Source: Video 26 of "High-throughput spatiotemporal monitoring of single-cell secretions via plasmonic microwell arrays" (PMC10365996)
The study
The authors place single cells in microwells on a gold nanohole sensor coated with receptors. Molecules binding the surface shift its optical resonance, so a camera sees a change in transmitted light, without fluorescent labels.

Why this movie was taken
It applies the method to primary human cells. Blood mononuclear cells from a second healthy donor were stimulated for 5 days (R848 and IL-2) and sorted as CD19+, CD27-high, CD38-high cells, termed antibody-secreting cells (ASCs); sorting does not prove that a given cell secretes. One cell is mapped. Colour is the computed absolute intensity change from the first frame (blue 0 to dark red 4000, colour bar), read as IgG bound to the surface. It is not a direct image of the cell: positions occupied by the tracked cell are masked out. The dotted circle is unlabelled, probably the microwell border (wells 200 µm wide). Single panel; printed clock 0 to 330 min, 34 frames, so apparently 10 min apart. No scale bar.

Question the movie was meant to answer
Does surface-bound signal change in the well over time, and if so when, where and in what spatial pattern?

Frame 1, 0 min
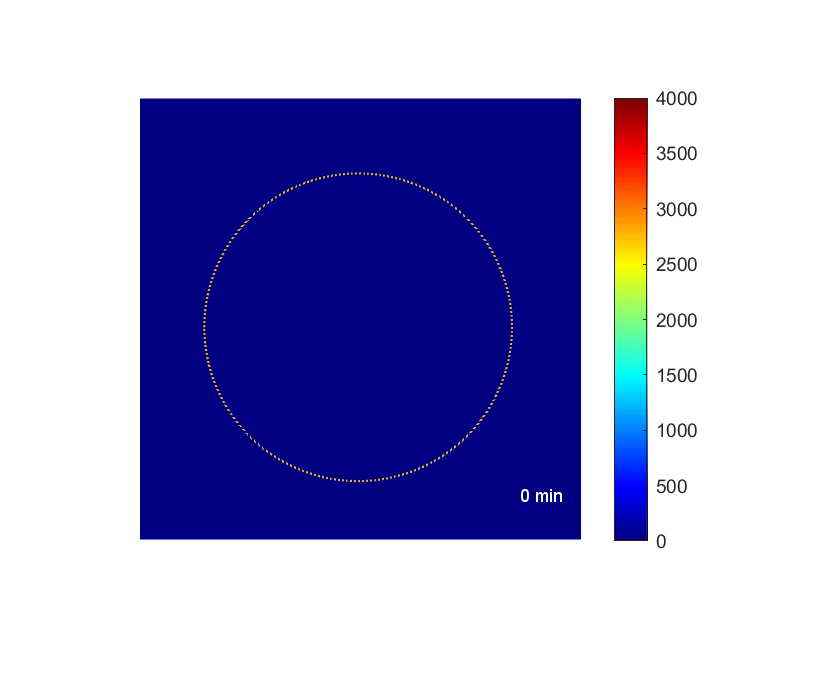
A single human B-lineage cell sits in a microwell, and the receptor-coated gold floor beneath it is about to record whatever antibody it releases. Five days of R848, which triggers TLR7/8, plus IL-2 pushed blood B cells toward plasmablasts, and the CD19+, CD27-high, CD38-high sort enriches for them. In such cells generally, an expanded endoplasmic reticulum folds and assembles heavy and light chains, the Golgi finishes their glycans, and vesicles release IgG continuously rather than from a stored pool. Released IgG diffuses across a well this size within minutes, but receptors near the cell meet the highest concentration and should capture it first. A secreting cell would therefore be expected to build a deposit that is densest around itself and fades outward, smeared along its path if it crawls. A cell that is not secreting, or makes IgM or IgA that the receptors may not capture, should leave the floor nearly unchanged.

At 0 min the map is zero inside and outside the probable well border, but only because this frame is the reference. It cannot show whether the cell is already secreting or whether IgG bound earlier, and neither the cell nor its position is visible; only binding added from now on will register.

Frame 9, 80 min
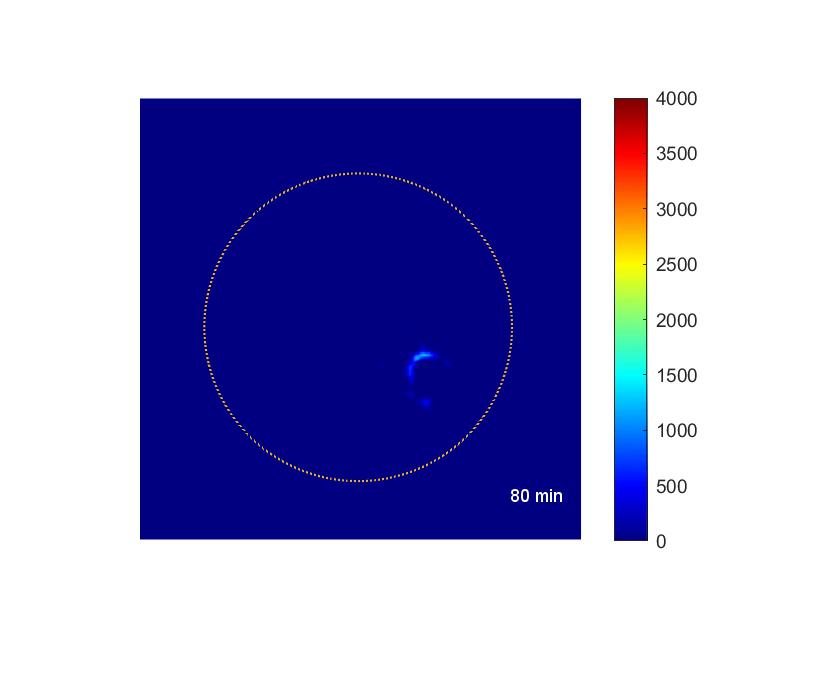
The cell has probably begun coating the nearby receptors with IgG: a faint arc of about 350 units at 50 min has strengthened in the same place to a peak near 1,200 by 80 min. The peak stood at only about 650 at 60 and 70 min, so nearly half of it arrived in the last 10 min. That could mean faster secretion, but a step this abrupt could also include a small shift of the cell edge. A non-secreting hybridoma cell in the same study flickers to about 600 units over a few square micrometres, so the 50 min signal alone would be weak evidence; its return in one place and growth above that level are stronger.

The arc and a weaker patch at the opposite end lie about 27 µm apart. In the companion transmitted-light movie the cell's dark body is about 19 µm across and stays put, so the gap is the masked cell plus some unloaded floor, not a crawled path; zero beneath the mask does not mean no binding there. The deposit is strongest on the side facing away from the nearest wall, which could reflect polarised release or uneven contact with the gold. The rest of the floor stays near zero, as expected if receptors capture IgG near its source.

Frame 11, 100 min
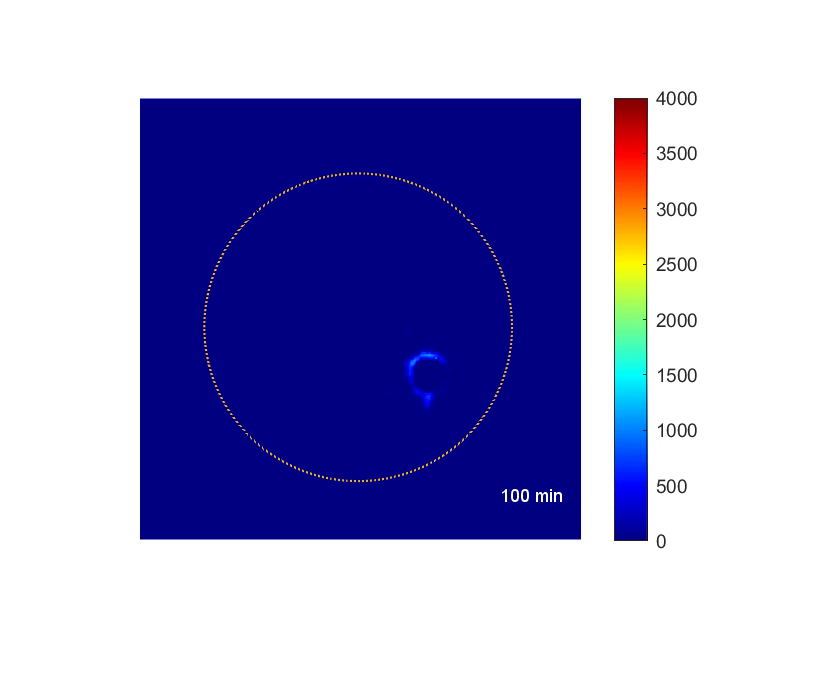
The cell has stayed in place and probably kept loading the receptors around it, so the IgG deposit is spreading around its edge rather than getting denser. By 100 min the separate patches have joined the main arc into a band covering roughly 60% of the rim, up from about 40% at 80 min, while the peak slipped to about 950 units at 90 min and returned only to about 1,070. The strongest stretch has barely moved, which argues against crawling. A plateau there could mean slower release or fewer free receptors, but small shifts of the cell edge could also hold it steady, so it does not prove that secretion slowed.

The dark centre enclosed by the band is now about 22 µm long, close to the masked cell itself, so receptors are now registering right up to the mask. The band reaches the far patch, leaving it as a short tail, perhaps a trace of uneven release or a brief protrusion. The wall-facing side remains near zero, so the pattern is still lopsided, and the distant floor shows no clear gain.

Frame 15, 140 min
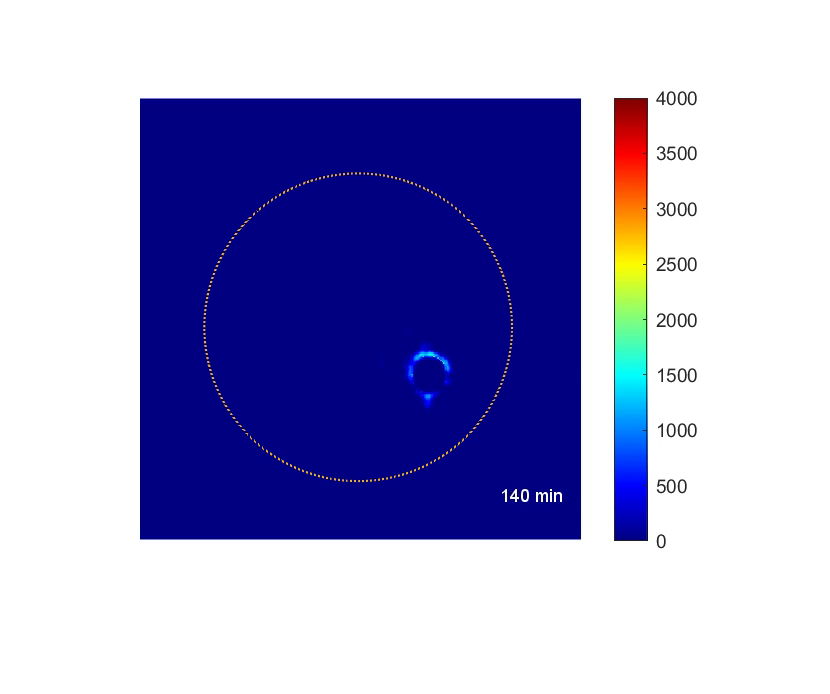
The cell has changed shape as well as probably continuing to release IgG, so the new signal on its wall-side flank has two possible sources. That flank read about 200 units at most at 100 min, was still at about 300 at 130 min, and reached about 1,000 by 140 min. In the companion transmitted-light movie the cell's edge moves outward on this same side by about half to one micrometre between 120 and 140 min. The gain may therefore be partly the cell edge itself rather than antibody newly captured there. The peak is still on the side away from the tail, at roughly 1,500. The late appearance of the flank weakens my earlier idea of fixed, polarised release.

The gain was not steady. The band thinned at 120 min, then strengthened over the next 20 min, while the stretch between the left flank and the tail has faded. Captured IgG should not leave and return so quickly if receptors hold it tightly, so part of this signal probably comes from small cell movements or mask changes. The tail keeps its place and its base has risen from about 600 to 1,000, after reaching about 1,150 at 130 min, which favours a lasting deposit over a brief protrusion. The distant floor remains near zero.

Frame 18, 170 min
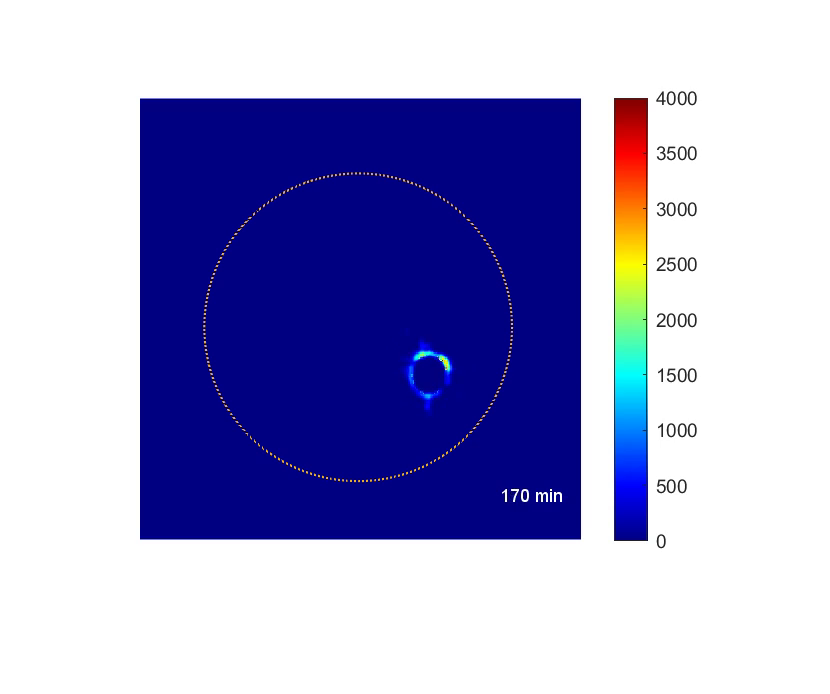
The cell is widening toward the flank where the signal rises fastest, so IgG capture and the cell's own edge cannot be told apart there. The wall-side flank, about 1,000 units at 140 min, has climbed through roughly 1,700 at 150 and 160 min to about 2,400 by 170 min, overtaking the side facing away from the wall, which has risen to about 1,700. In the companion transmitted-light movie the cell edge on the wall side and shoulder advances a further half micrometre or so over these 30 min, making its dark body about a tenth larger in area than at 100 min. If captured IgG supplies most of the signal, receptors there were not saturated at the 1,000-unit plateau I noted at 100 min.

The shifting peak further weakens fixed, polarised release. The ragged inner edge of the strongest patches lies against the mask border, where a spreading cell edge would add signal; the main arc, farther from this bulge, is the safer sign of continued release.

The faded stretch near the tail has refilled, nearly closing the ring except for a gap toward the wall. The tail's base persists at about 1,000, and a short spur has strengthened on the opposite side. The distant floor remains near zero.

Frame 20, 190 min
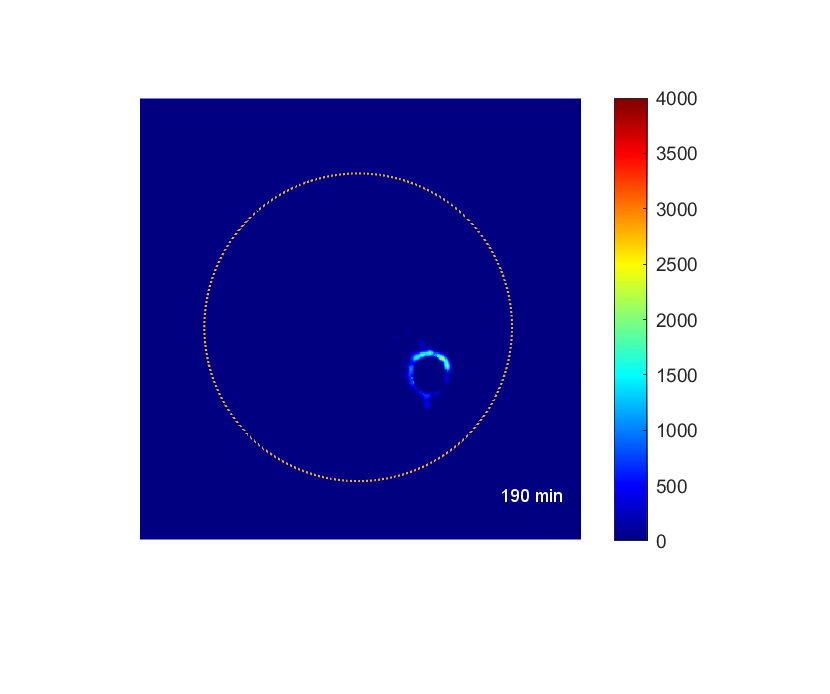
The cell has not visibly added to its IgG deposit over these 20 min. The signal held or rose slightly to 180 min, then lost nearly 30% of its total in a single 10 min step while the cell stayed in place. The wall-side flank, about 2,350 units at 170 and 180 min, now reads about 1,700, and the tail's base has dropped from over 1,000 to roughly 600. Part of the earlier peak was therefore transient.

Tightly captured IgG should not leave this fast. The flank lost its brightest signal along its ragged inner edge, and in the companion transmitted-light movie the cell's dark body shrinks very slightly at the same step, so the edge itself was probably adding signal. A change in how the whole ring was recorded, or some IgG unbinding, remains possible, because nearly every stretch fell together. The middle of the arc facing away from the tail slipped least, from about 1,600 to 1,530 units, making it the better evidence for a lasting deposit. The tail's stalk also persists, while the opposite spur has weakened. The distant floor remains near zero.

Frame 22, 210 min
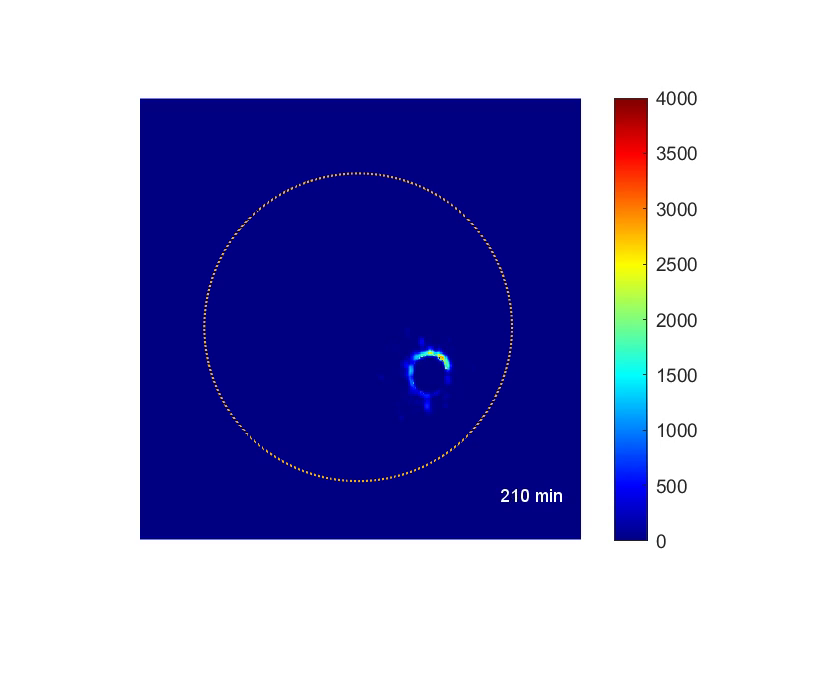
The cell is probably still releasing IgG in place, but the deposit has regained only part of what it lost. The fall continued to 200 min, and the ring then jumped by about a third in one 10 min step, ending somewhat below its 180 min total. Recovery was selective. The middle of the arc facing away from the tail rose from about 1,500 units at 190 min, through 1,400 at 200 min, to about 1,900, with points near 2,500. This is its highest level so far and lies off the ragged edge, so it is better evidence for added IgG than the wall-side flank, which stayed near 1,800. The flank away from the wall reached about 1,100, while the tail's base slipped to about 540.

The shoulder reads about 2,400, with hottest points near 2,800 on its inner edge. The companion transmitted-light movie shows a small bright body developing just inside the cell at this edge from about 190 min, perhaps a vacuole or bleb, so the cell could be altering the signal there.

The tail has strengthened and lengthened outward, and faint patches of a few hundred units at most now lie beyond the ring. Diffusing IgG should give a smoother halo, so these specks could be noise near the detection limit. The gap toward the wall remains.

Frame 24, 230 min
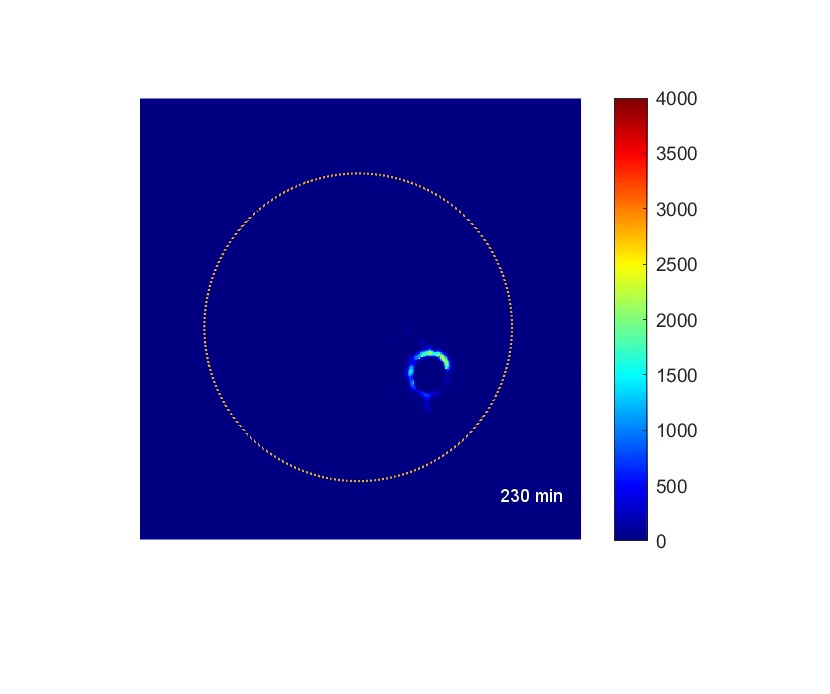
The cell has stayed in place and shows no net gain in captured IgG over these 20 min; the ring's total held at 220 min and then fell by about a seventh. This interval therefore says more about which signal lasts than about secretion rate. The arc facing away from the tail keeps its mid-stretch near 1,800 to 1,900 units, with points above 2,000, as expected if receptors there hold IgG tightly. The flank away from the wall has edged up from about 1,100 to 1,270, so slow release probably continues, though a change this small is within the earlier fluctuations.

The shoulder's hottest points brightened at 220 min, then fell to about 2,400 by 230 min. Such a quick reversal on the inner edge fits slight cell movement better than a burst of secretion followed by unbinding.

The tail has weakened and the scattered specks beyond the ring have faded, so they give no support for outward spread. The two small patches just beyond the arc remain, weaker, in the same places, which suggests local binding or surface defects rather than pure noise. The gap toward the wall persists, and distant receptors show no detectable gain.

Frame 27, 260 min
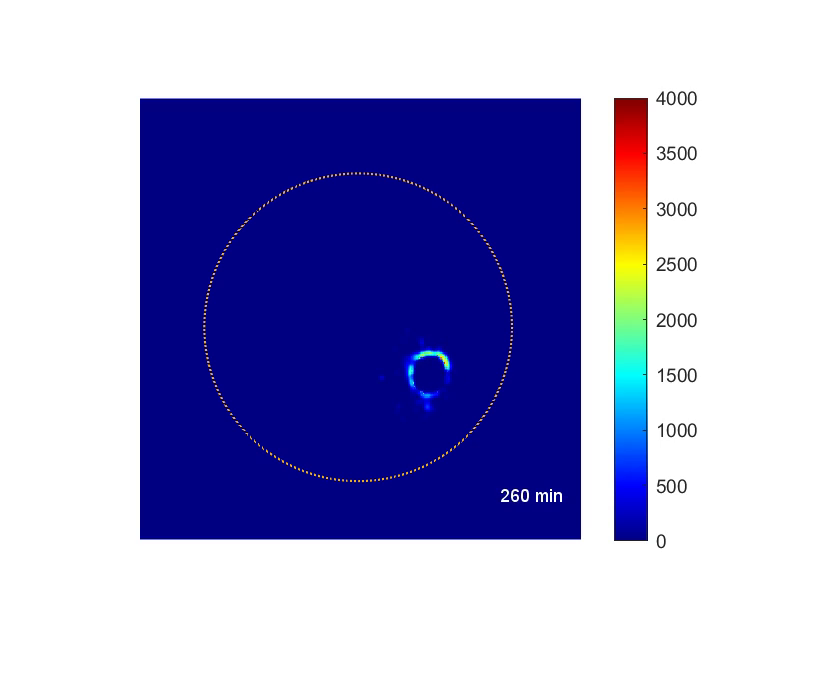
The cell is probably still releasing IgG slowly from the same spot, although the ring flickered on the way: its total rose at 240 min, fell back at 250 and rose again at 260, ending about 30% above 230 min. The largest lasting-looking gains are on less-covered stretches. The part of the arc next to the flank away from the wall has gone from about 1,060 units to 1,530, that flank from about 1,270 to 1,570, and the rim at the tail's base from about 610 to 970. Most of this arrived in the last 10 min, so it needs to persist to count as deposit. The mid-arc has held near 1,900, so receptors there may be filling or capture may be nearly balanced by unbinding; neither can be told from this map.

The shoulder stays at about 2,200 to 2,400, with points near 3,000 on its inner edge, where cell movement can add signal. The tail brightened, faded and brightened again, so its latest rise is not secure evidence of secretion.

Two specks beyond the arc still recur in place, while others come and go. Distant receptors otherwise remain near zero.

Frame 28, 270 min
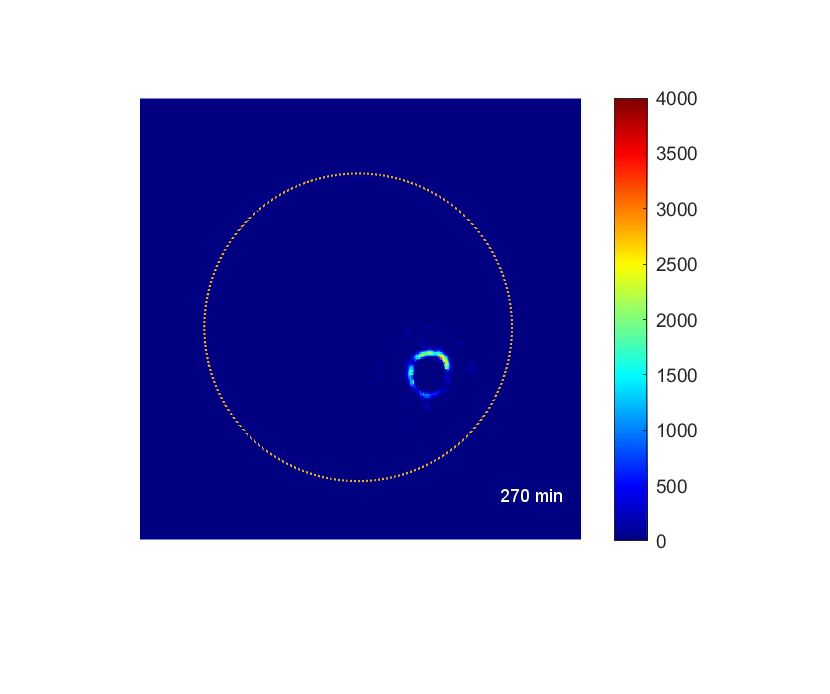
The cell has held its place without a net gain in captured IgG over these 10 min; the ring's total slipped by about a sixth, so any continuing secretion is adding too little to show above the flicker. The loss is mainly in weak signal: the tail faded from about 620 units to a trace, and the stretch between the left flank and the tail also dimmed. The mid-arc stays near 1,900, the shoulder near 2,250 with a roughly 3,000-unit inner edge, and the flank away from the wall near 1,550. These steady stretches are what tightly held IgG should look like, but they cannot separate slower release from receptors filling up.

The rim at the tail's base has slipped only from about 970 to 870, still above its 230 min level, so most of the gain there has lasted one more frame even though the tail beyond it has not. Of the recurring specks beyond the arc, the nearer has dimmed, and a faint one toward the wall, first seen at 250 min, is back in the same place. Such shuffling gives no sign of IgG spreading outward.

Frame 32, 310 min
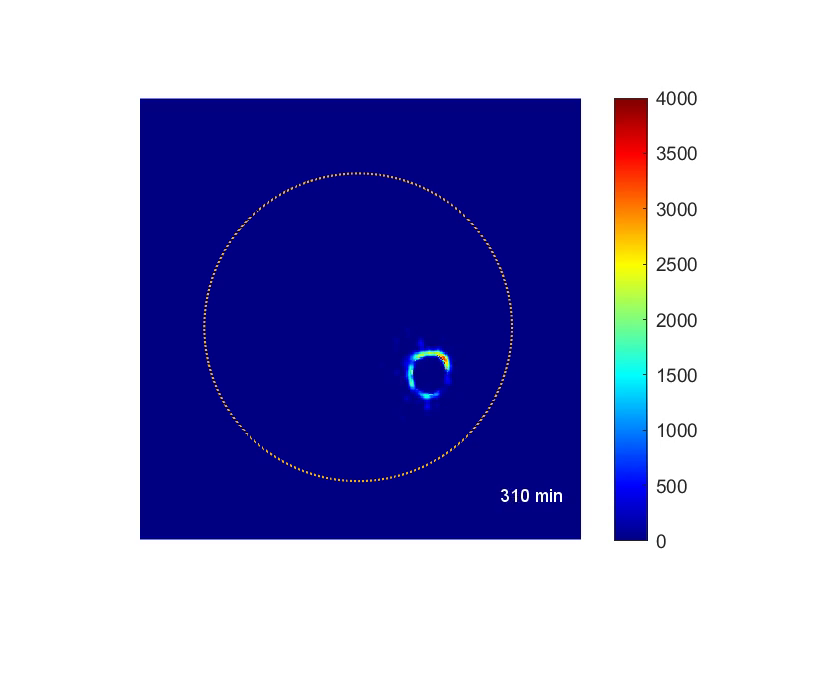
The cell is probably still releasing IgG from the same spot, and the deposit has strengthened around nearly the whole rim, by about half since 270 min. After a slow rise to 300 min, the ring gained about 20% in the last 10 min: the mid-arc went from about 1,800 units to 2,200, its end nearest the flank away from the wall from about 1,570 to 2,000, that flank from about 1,300 to 1,670, and the shoulder from about 2,700 to 3,000. The mid-arc's rise argues against saturated receptors there. In the companion transmitted-light movie the cell's outline does not grow at this step, so an advancing edge explains it poorly. A gain this simultaneous is abrupt for steady secretion, however, so a shared change in imaging near the cell could contribute.

The rim at the tail's base climbed more gradually, from about 870 through 1,180 at 290 min to about 1,550, which is what steady accumulation should look like. The thin junction between the flank and the main arc has filled in to nearly 800 units. The lower wall-facing side stays weak, at about 400 or less.

The tail has returned to about 360 and the nearer speck has brightened, while the outer one and the speck toward the wall have faded, so there is still no clear outward IgG front.

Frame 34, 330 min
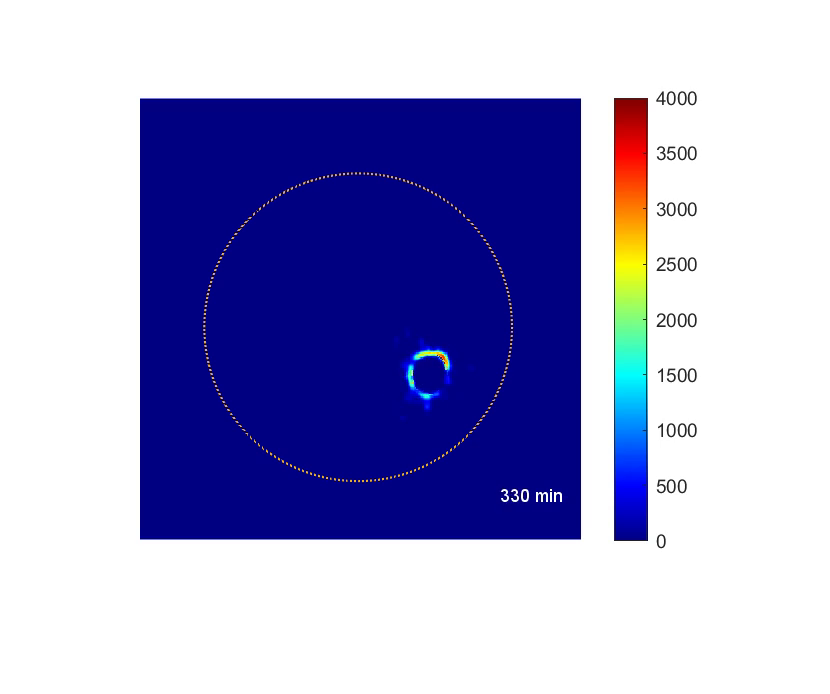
The cell is probably still releasing IgG from the same spot, and the ring-wide rise of 310 min has held. The total gained a further 10% at 320 min and stayed level at 330 min. The mid-arc, about 2,200 units at 310 min, passed 2,300 at 320 min and reached about 2,500 at 330 min, so receptors there can still take up more if this is IgG. Signal that stays for 20 min after an abrupt gain fits a deposit better than the reversal after 180 min did.

The shoulder holds just below 3,000 with hotter points on its inner edge, and the tail's base stays near 1,600. The flank away from the wall has small brighter points on its inner edge and has risen to about 1,850, but its junction with the main arc has thinned again, so the filling seen at 310 min was not a lasting deposit. The tail has strengthened modestly, while the outer specks keep changing.

Over 330 min the floor gained a lasting, lopsided ring beside a nearly stationary cell, with almost nothing farther out. That fits local capture of secreted IgG. The companion transmitted-light movie shows the cell's dark body growing by about a sixth in area, mostly between 120 and 180 min and toward the shoulder, so its edge probably contributes there, and this map alone cannot prove the signal is IgG.

